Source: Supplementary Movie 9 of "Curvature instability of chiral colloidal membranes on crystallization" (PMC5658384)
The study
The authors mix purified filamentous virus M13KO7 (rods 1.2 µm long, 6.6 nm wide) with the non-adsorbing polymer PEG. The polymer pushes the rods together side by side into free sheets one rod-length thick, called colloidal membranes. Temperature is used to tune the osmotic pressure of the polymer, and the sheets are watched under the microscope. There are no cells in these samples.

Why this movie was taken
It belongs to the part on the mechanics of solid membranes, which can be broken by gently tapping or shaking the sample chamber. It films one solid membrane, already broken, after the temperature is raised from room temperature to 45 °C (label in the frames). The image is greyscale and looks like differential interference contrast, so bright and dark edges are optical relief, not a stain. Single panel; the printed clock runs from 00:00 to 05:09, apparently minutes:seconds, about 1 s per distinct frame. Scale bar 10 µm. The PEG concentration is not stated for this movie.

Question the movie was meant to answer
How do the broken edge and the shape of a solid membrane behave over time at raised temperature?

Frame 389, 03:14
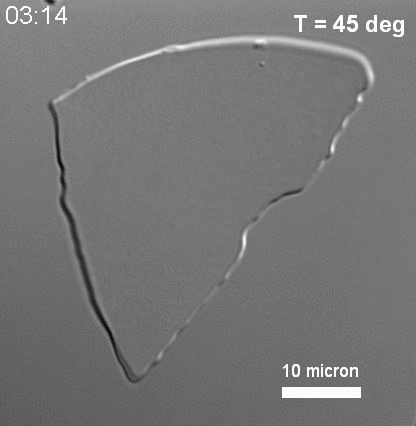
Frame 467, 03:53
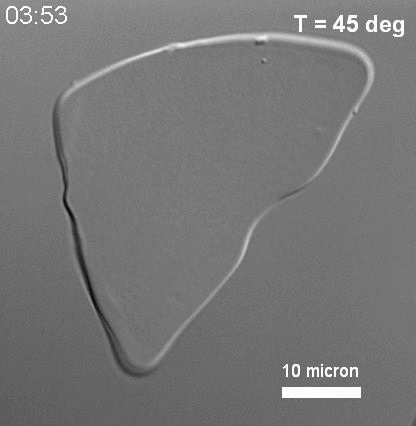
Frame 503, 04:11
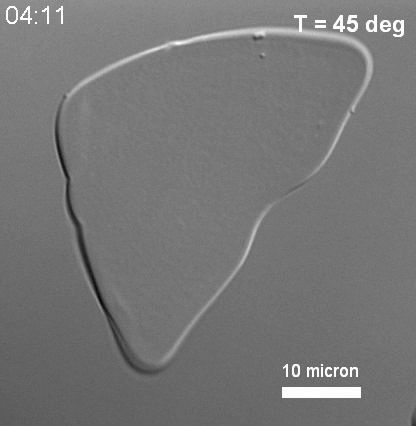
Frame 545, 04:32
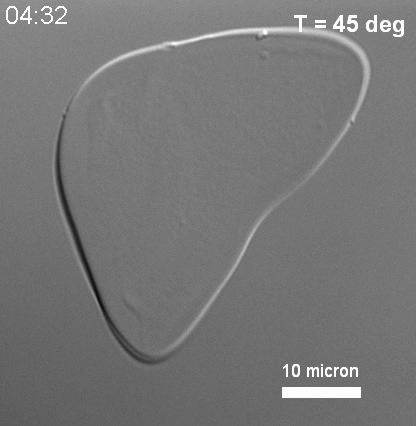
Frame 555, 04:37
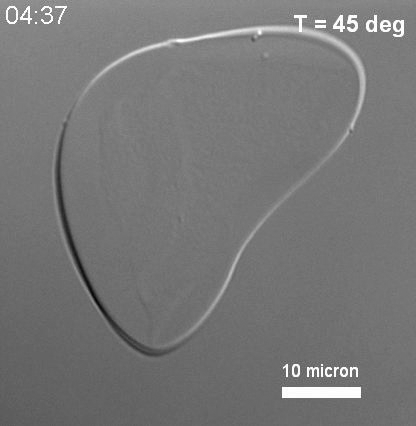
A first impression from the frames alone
The edge becomes mobile about 75 s before the interior visibly melts. Frames: corners and kinks round from about 03:11, and the kinked flank is smooth by about 03:34. The interior stays grainy and the paired markers keep their spacing until about 04:29-04:32. Edge specks meanwhile slip along the contour past nearly fixed interior particles. Inference: this resembles edge premelting, where rods with fewer neighbours flow while the lattice behind them is still solid. It would mean the fracture is healed by a thin fluid rim rather than by bulk melting. The background describes broken solids but no such intermediate state. Creep of a still-solid edge, or grain too weak to show a thin melted band, remain possible.

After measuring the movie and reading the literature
Broken virus sheet heals its edge before melting
When one broken solid sheet of rod-shaped viruses was warmed, the small teeth on its right-hand broken edge went smooth about 70 s before the sheet 2-3 µm behind them lost its solid texture, and the inside then melted from the rim inward.

What could not be tested comes first: the movie has no labelled rods and no temperature record, and optics hide the outer 1.3 µm. Whether the moving rim is fluid, and whether it has a fixed width, is inference. All counts come from one sheet.

The order of events is real. On the right fracture flank, 11 usable tooth features could be followed: 9 vanish at frames 401-421, one at 425, and one belonging to the large notch at 533. Two of the ten early losses flicker back briefly. Behind the same flank, texture 2-3 µm inside stays in its solid range to frame 541 (upper) and 551 (lower), then reaches the fluid level by frames 561-571. The lag is about 65-75 s. The left flank heals later (8 of 8 kinks at frames 453-541, most of them under one pixel) and its interior melts by 551, so the order holds in 3 of 3 sectors but the lag does not. Two of three edge specks slide along the outline while an interior pair keeps its spacing to within about 2%. The texture measure works in Movie 2, where it reads 1.4-1.6 for fluid and 4-5 for solid, and falls from the rim inward on heating.

Against the first reading: mobility is not along the whole outline, since the left kinks persist and the speck on the unbroken arc stays put. The interior pair had spread 5% from frame 201 on. Corner radius and traced roughness gave no clean early onset. Close to the rim the texture measure cannot tell solid from fluid, and a weak dip at frame 421 leaves early softening there open.

The interpretation is partly supported. A fluid edge around a solid bulk is not a new state: the paper says a thin liquid layer encloses the solid membrane, shows edge rods mobile for ten days, and says heating anneals the broken edge by starting fluidization. Its reason is chirality, not fewer neighbours; this movie tests neither. What is left is timing: broken edges stay jagged for ten days despite mobile edge rods, so warming must change the edge, and here it did so about a minute before the lattice just behind visibly melted on the right flank.

Surface premelting followed by an inward front is known in other colloids. A stable premelted rim and the slow start of ordinary surface melting look the same here. This is an extra detail of a known kind, from a single sheet, with no second broken sheet to repeat it.

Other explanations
1. Focus change or unbuckling. AGAINST: teeth survive earlier focus swings (frames 205-385) and 8 of 11 usable dips never return, two returning only briefly, the notch being lost last; the smoothed flank is a sharp line at frame 421. FOR: the left corner is defocused at frames 421-451, so early corner rounding is weak evidence and is not counted. 8%.
2. Creep or rod-by-rod exchange on a still-crystalline edge. FOR: shape change up to frame 525 is only about 0.9 µm; paper reports attachment and detachment of edge rods. AGAINST: two edge specks slide 2-4 µm; jagged edges stay for 10 days without heating. Not excluded, 15%.
3. Interior already fluid by 03:14. AGAINST: grain behind each flank stays at its solid level, and the same measure reads 1.4-1.6 fluid and 4-5 solid in Movie 2. 3%.
4. Heating uneven across the field. May explain right before left; untested, no temperature map.

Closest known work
Nearest: PMC5658384 (the source, opened). Same sheets; fluid edge on a solid bulk, and healing on heating, are already stated. It ascribes the fluid edge to chirality (edge twist), not fewer neighbours. Left as new: only the timing and order of healing in this movie.
PMC10022898 (opened, selected passages): surface premelting, then a propagating melting front, in colloidal glasses, stated to be like crystals; differs in spheres, no fracture.
PMC9633806 (opened, selected passages): liquid film at the surface of a melting two-dimensional colloidal glass; differs in spheres, glass.
PMC8948282, PMC4411290: search abstracts only, not opened.
Eight searches of open papers gave none on healing of a broken colloidal membrane edge.

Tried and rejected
Corner radius from the traced outline: too noisy, no clean onset before about frame 505, so corner rounding from 03:11 is not confirmed by that measure. Traced-contour roughness of the upper right and lower right flank did not fall cleanly (0.5 stays about 0.45; lower right rose to 0.4 at frames 501-531), because the radial trace is poor there; edge contrast was used instead. Near-rim 1.3-2 µm grain: solid and fluid overlap. Frame-to-frame fluctuation maps: hardly separate solid from fluid. Third interior speck: poor tracking, dropped. Outlined area drifted 955 to 1010 µm² over frames 201-541, unexplained (unbuckling, focus or swelling). Movie 2's upper-left dent opens before its melted ring shows, but unbuckling explains it as well, so it is not counted. Movie 3 edge rods were not tracked here; the paper's values are cited.

